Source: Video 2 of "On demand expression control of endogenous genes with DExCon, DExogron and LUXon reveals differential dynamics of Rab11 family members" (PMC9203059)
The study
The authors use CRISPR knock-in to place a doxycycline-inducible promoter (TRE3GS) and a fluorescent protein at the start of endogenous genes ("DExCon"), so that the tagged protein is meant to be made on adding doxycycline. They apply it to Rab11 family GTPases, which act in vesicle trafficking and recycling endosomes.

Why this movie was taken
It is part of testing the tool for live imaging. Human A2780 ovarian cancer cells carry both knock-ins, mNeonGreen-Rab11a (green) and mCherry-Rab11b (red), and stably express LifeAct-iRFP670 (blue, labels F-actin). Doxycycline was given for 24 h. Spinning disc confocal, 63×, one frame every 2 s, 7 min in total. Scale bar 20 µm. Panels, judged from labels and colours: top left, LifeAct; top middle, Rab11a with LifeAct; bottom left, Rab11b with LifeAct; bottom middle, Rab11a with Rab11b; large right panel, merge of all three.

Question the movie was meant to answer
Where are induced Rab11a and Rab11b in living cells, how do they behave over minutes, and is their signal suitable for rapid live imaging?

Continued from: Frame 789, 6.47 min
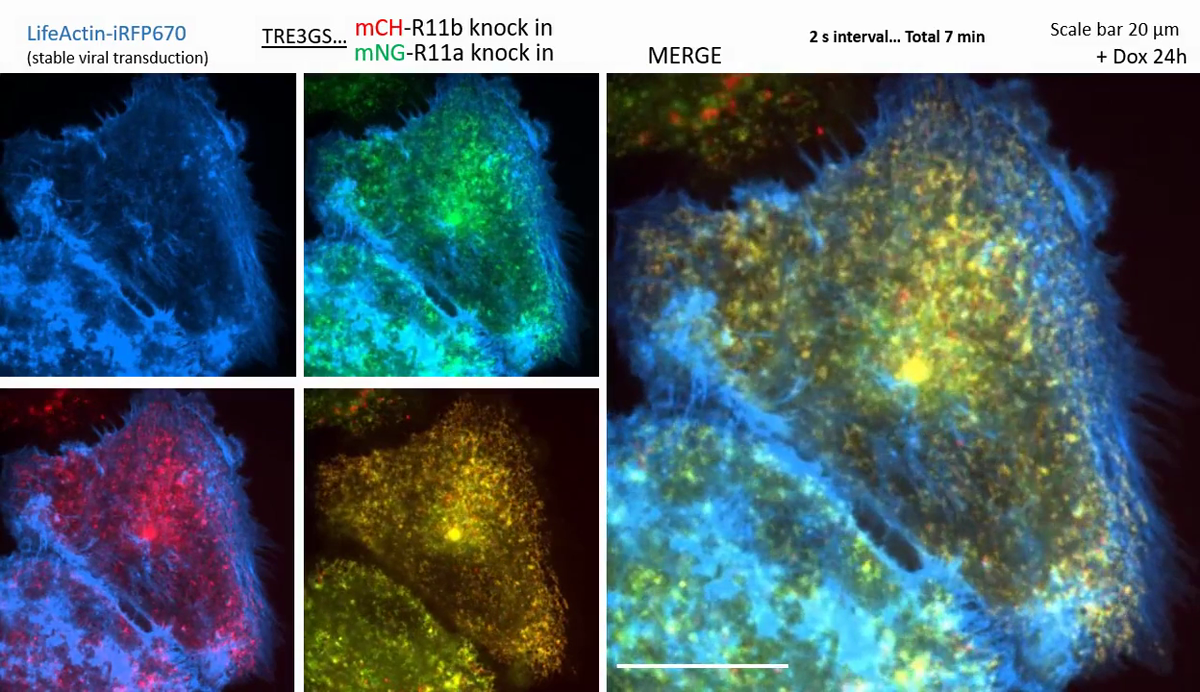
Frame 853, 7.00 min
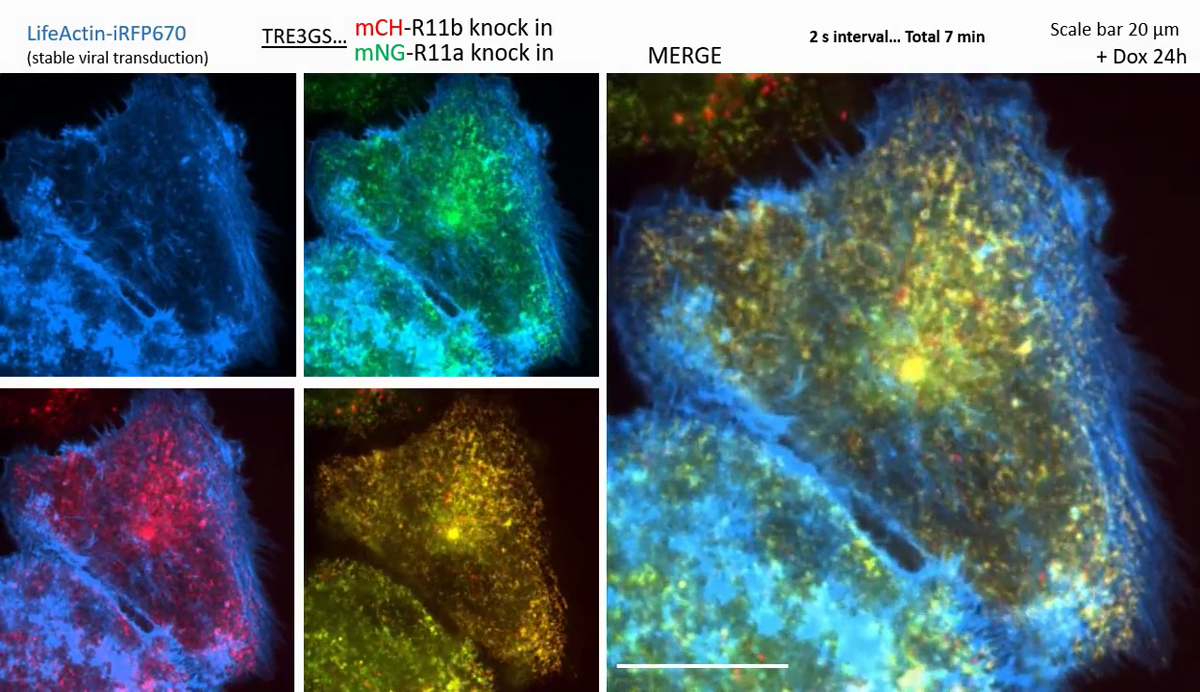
The two cells part further along their border as the movie ends. The older gap extends as a narrow cleft between two parallel actin bands toward the side corner, yet an actin strand still bridges the gap, so a tether remains. Retraction would explain this, although earlier openings elsewhere on the border reversed. The side-corner actin patch shrinks and loosens, while a small new one forms among Rab11 puncta above the cluster from about 6.7 min, so patch assembly continues. Over the whole movie the free margin has drawn back in places, by up to about 3 µm, while the concave edge facing the third cell has advanced by about 2 µm; the cell is remodelling its outline rather than sitting still.

The Rab11a/Rab11b cluster has held its place throughout, as a stable recycling compartment would, while its surrounding carriers keep reshuffling. A Rab11b-rich spot just above it also stays put, so the paralogues are not fully mixed even here. Both tags remain readable after 7 min, supporting rapid live imaging, although the displayed Rab11a signal outside the cluster has fallen by about a quarter and Rab11b by about a tenth, most simply by bleaching. Crowding still prevents tracking most carriers or proving cargo delivery.

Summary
Rab11 GTPases mark recycling membranes that, from other work, return cargo to the cell surface using motors. Here, 24 h after doxycycline, Rab11a and Rab11b share many puncta and one compact cluster beside the probable nucleus. The cluster holds its place to within about 0.6 µm from 0.00 to 7.00 min while surrounding puncta reshuffle within seconds (already by 0.21 min), as expected of a pericentriolar compartment exchanging carriers. In companion movies of the same double knock-in line, a similar cluster sits where microtubules converge and contains transferrin, a recycling cargo.

Actin works on a slower timescale. LifeAct-rich patches beside the cluster relocate to its nuclear side by 1.12 min, are compact by 2.02 min, fragment from about 4.5 min and are nearly gone at 7.00 min, without displacing it. The large upper patch spreads by 1.12 min, drifts toward the free margin and has mostly dispersed by 5.59 min, while patches at the side and far corners build up. The border with the adjoining cell fluctuates: a pocket near the junction is open at 0.00, shut by 2.0, open again from 2.5 and shut by 3.2 min, another at the side corner opens from 4.0 to 6.0 min, and one gap stays open throughout and lengthens at the end. The cell's free margin draws back in places while its concave edge advances.

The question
The movie answers it partly. Location is clear: 0.00, 3.80 and 7.00 min show both paralogues in puncta reaching the cell margin and in one shared central cluster, with incomplete overlap. Behaviour is partly shown: puncta reshuffle, the cluster persists and a few shared puncta park, two of them from about 5.4 min. One carrier at 4.12 min moves about 1.5 µm with both paralogues on it, so cotransport occurs at least once, but crowding prevents reliable tracking of most directions and speeds. Both tags remain readable at 7.00 min, supporting rapid imaging; outside the cluster, displayed Rab11a falls by about a quarter and Rab11b by about a tenth, which must be allowed for when comparing paralogues over time. No uninduced cells appear in this movie; in a companion movie, related knock-in cells stay dark without doxycycline. Whether induced levels match native ones is not tested here.

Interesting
1. Some stationary puncta are Rab11b-rich, one over the nuclear region throughout and one above the cluster later; the third cell has many. They could be paralogue-specific domains, or degradative compartments where mCherry outlasts acid-sensitive mNeonGreen (pKa below 4.5 against 5.7, PMC6508812), although tags facing the cytosol would first have to be engulfed. Faster loss of the Rab11a signal cannot explain those already present at 0.00 min. Swapping tags, labelling LAMP1 and neutralising lysosomes would separate these.

2. An actin ring about 1 µm across forms near the concave edge from about 4.0 min, and Rab11a and Rab11b accumulate there, peaking about 0.4 min after the actin. It may be a macropinosome or other actin-coated vesicle entering the recycling pathway. I am confident of the order but this is one event. Fluid-phase dextran with Rab5 and Rab11 markers, and counting such rings, would test it.

3. Actin patches reform beside the cluster within about a minute. They may be cortical networks merely overlying it, or actin tied to endosomes: in A2780 cells with induced Rab25, actin surrounds perinuclear recycling endosomes, and either nocodazole or low-dose cytochalasin D disperses them (PMC12227070). So the cluster's independence from individual patches does not exclude a role for actin. Three-dimensional imaging, Arp2/3 or formin inhibition and microtubule depolymerisation in this line would test both.

4. The adjoining cell keeps about 1.4 times the central cell's Rab11a:Rab11b ratio from start to end, even as both ratios fall together. Unequal induction, allele number or protein turnover could explain it. Flow cytometry over a doxycycline time course, genotyped clones and per-cell transcript counts would distinguish these.

